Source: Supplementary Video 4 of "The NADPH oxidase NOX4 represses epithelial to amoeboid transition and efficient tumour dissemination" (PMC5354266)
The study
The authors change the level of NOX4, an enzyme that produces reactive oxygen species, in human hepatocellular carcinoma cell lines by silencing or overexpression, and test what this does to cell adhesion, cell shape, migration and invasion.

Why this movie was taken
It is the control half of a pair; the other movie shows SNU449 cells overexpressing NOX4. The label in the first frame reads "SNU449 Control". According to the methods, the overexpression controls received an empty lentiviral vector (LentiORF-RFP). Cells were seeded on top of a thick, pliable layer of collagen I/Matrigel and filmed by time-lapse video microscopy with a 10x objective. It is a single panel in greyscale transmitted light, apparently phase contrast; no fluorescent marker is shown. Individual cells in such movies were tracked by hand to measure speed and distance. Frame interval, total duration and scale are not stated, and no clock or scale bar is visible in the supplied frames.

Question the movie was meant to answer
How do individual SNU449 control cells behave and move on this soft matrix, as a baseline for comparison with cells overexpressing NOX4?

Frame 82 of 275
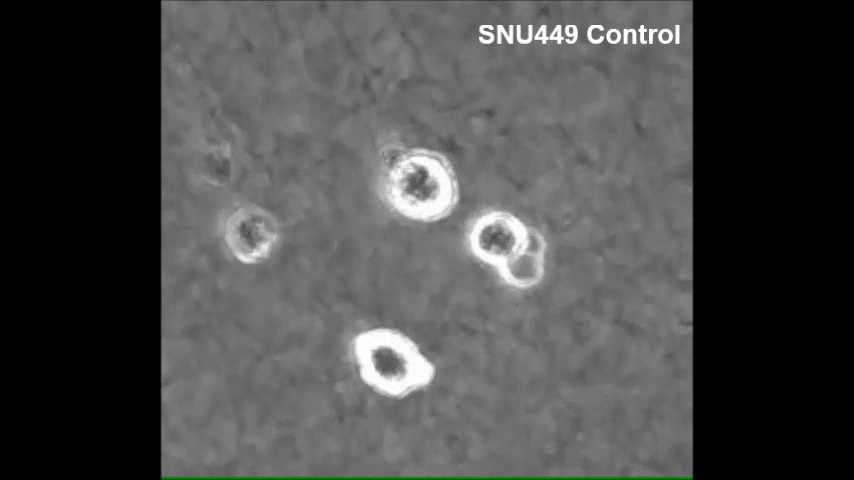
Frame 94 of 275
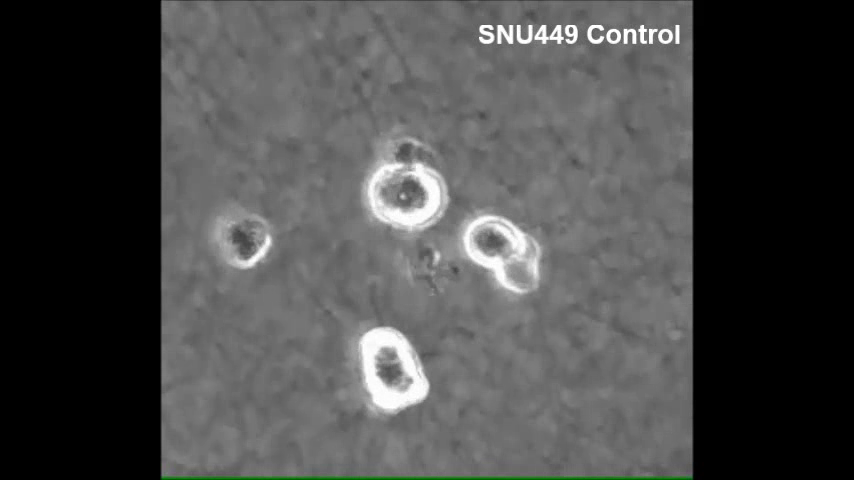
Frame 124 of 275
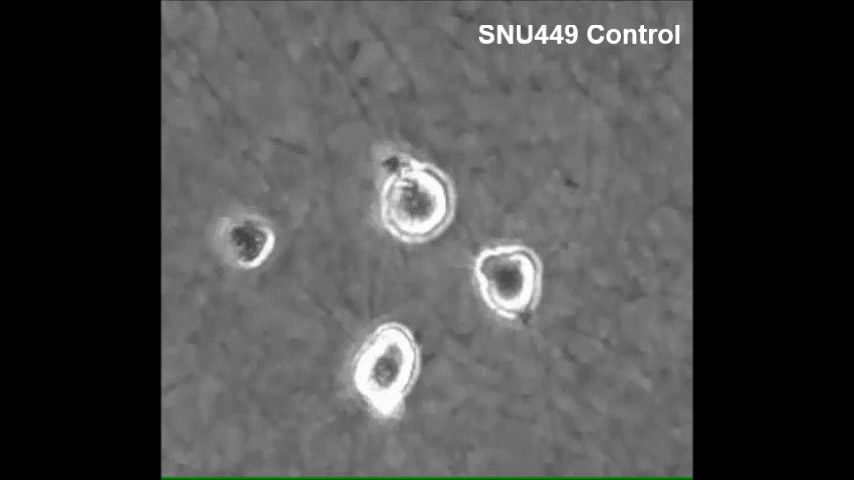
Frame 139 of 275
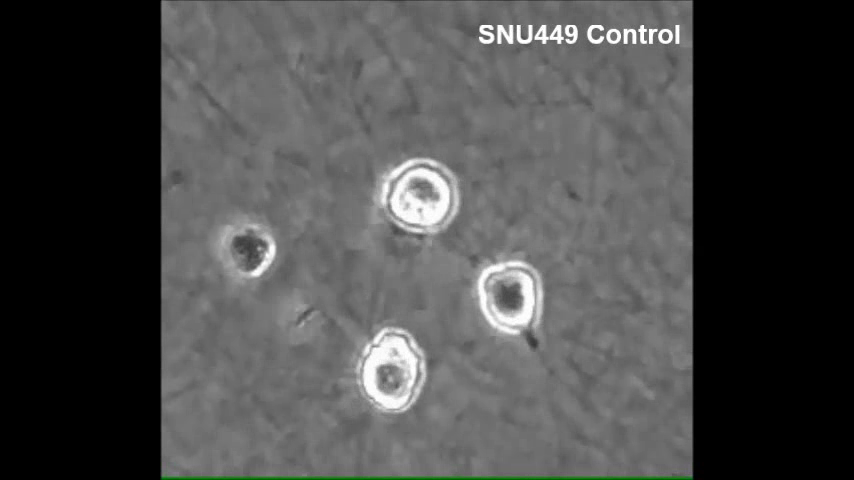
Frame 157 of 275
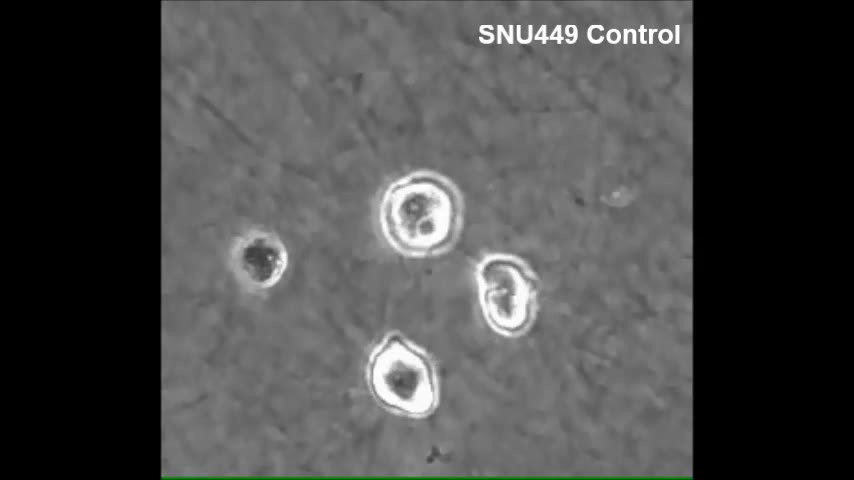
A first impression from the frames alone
Polarity flips on one remembered axis: the cell swaps ends on a fixed line instead of choosing new directions. Seen: nearly every later protrusion falls on one line. Pale lobes and strands form at the pole away from the upper cell (79-141, 164-219, tip 235-250). Dark lobes or tapers form at the pole facing the upper cell (149, 197-219, 224-235). The two overlap at 197-219 and 235. The far pole is reused at least three times. After the strand is lost at 224, its new tip forms on the remaining gel line. Notes call this repeated repolarisation with little persistence, but axis and direction seem separate: the direction is unstable while the axis is stable. Inference: aligned matrix, retraction fibres or persistent adhesion sites could store the axis while contractility flips the sign, so low persistence would not mean random motility.

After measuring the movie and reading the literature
One liver cancer cell keeps reusing one line
In the control movie, one of three live liver cancer cells on a soft gel repeatedly put out and withdrew projections at two opposite ends of about the same line, and in four episodes its thin projection came out near the same line in the gel.

What could not be shown comes first. No measurement establishes that a gel line directs this cell. A contrast test ahead of the strand found the track strongest in only 5 of 20 windows, all before f76, when the strands had not begun. No chance model for strand reuse was run, and gel memory could not be told from memory inside the cell, because the body stays as close to the line as the strand does. There is no collagen or actin channel.

What is seen concerns one of three live control cells. After removing repeated frames (100 distinct images) and gel drift, the right-hand cell's long axis stays near 121 degrees from f76 (Rbar 0.91); before that it wanders (0.28). The other two control cells are looser over the same span (0.56, 0.59). Its steps are axial (0.52, p<0.0002), theirs are not. Lobes and strands recur at both ends of this line. So the description of a stable axis with an unstable direction holds for this cell in this period.

Several results weaken it. Shape changes slowly, leaving about nine independent samples; trajectory elongation barely exceeds a random walk (p=0.044); other cells hold an axis as well in short blocks. When only elongated images are used, the few from NOX4 cells are also narrow (0.87, 0.97). The ends do not cleanly swap: strand and opposite lobe coexist at about f198-220.

The thin strand is the most concrete result. Four episodes lie within about 5 px on average of one gel line, but that line was drawn from the third, so three are independent. During the longest episode the body moves toward the strand; on its loss it moves back 12 px in one image (a larger value rests on a damaged frame). A bare line remains and the next tip lies on it. Gel alignment in that sector is high during and after the strand, though already 0.30 at the start.

Ordinary contact guidance or adhesion reuse on a gel strand is the best explanation, about 60%, with slow bipolar shape change next. In Video 2 one line precedes one protrusion, by eye; no other movie repeats the end-swapping.

The paper's Fig. 5 gives tracks, speed and distance only. The nearest known work opened is self-made contact guidance in single cells (PMC8956187); oscillation within a cell's own footprint is also known (PMC8257581). Only re-extension on a lost strand would be new, and one cell cannot establish it.

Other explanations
1. Slow shape change in a bipolar cell, so that few events are independent. About 20%. For: about 8-image correlation time, random-walk p=0.044, other cells equally stable in short blocks, elongated NOX4 images also narrow. Against: the strand returns after near-rounding, and step direction is axial only in this cell.

2. Mechanical coupling to the upper cell. About 10%. For: a line joins the two from about f128 and the f223 taper points along it. Against: from f148 the axis is mostly 10-25 deg off the line joining the cells. Not tested by any separation of the cells.

3. Internal memory of poles without a matrix role. About 7%. For: body offset from the strand line is as small as strand offset, so the data do not exclude it. Against: the bare line remaining at f226.

4. Artefact (drift, repeats, debris, codec). About 3% for the main result. Repeats removed and drift registered. Debris affects single outlines (f226, f252-262) and f228-231 are damaged, which weakens the recoil size.

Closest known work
Nearest: PMC8956187 (opened in passages). Single HT-1080 cells align collagen and this supports their own persistence. Same: a self-made guidance axis in collagen. Left as new, if true: loss of a strand and re-extension on the same line, with ends alternating, in a rounded HCC cell.

PMC8257581 (opened in passages): MDCK cells oscillate on printed 1D fibronectin tracks because they reverse at the edge of their own footprint. Same: stable axis, unstable direction, external memory. Differs: imposed track, chemical footprint.

PMC5662575 (opened in passages): individual HT-1080 protrusions follow local fibres and retract off-axis. Differs: pre-aligned fibres; reuse after loss not seen in the passages read.

PMC13365295 (opened in passages): model in which repeated retraction cycles align matrix and polarise a cell. Differs: simulation, static cell centre.

PMC7153896 (abstract only): pole-to-pole reversals on short microlanes; imposed geometry.

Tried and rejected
- Gel line forming with the strand: not supported by the fan test (track strongest in 5 of 20 windows, all before f76), although the sector measure rises.
- Fixed axis for the whole movie: rejected, f1-75 Rbar 0.28.
- Same late behaviour in all control cells: rejected, 1 of 3.
- NOX4 cells as a clean negative: rejected. All-image Rbar 0.33 and 0.68, but elongated-only 0.87 and 0.97 on few images; that movie was not gel-registered.
- Axis equal to the line to the neighbour: off by mostly 10-25 deg from f148.
- Strand as passive rear tail: not favoured, the body advances toward it.
- Elongated trajectory as proof: weak, p=0.044.
- 26 px recoil: reduced to 12-15 px, since f231 is damaged.
- Gel memory separated from cell memory: not achieved.

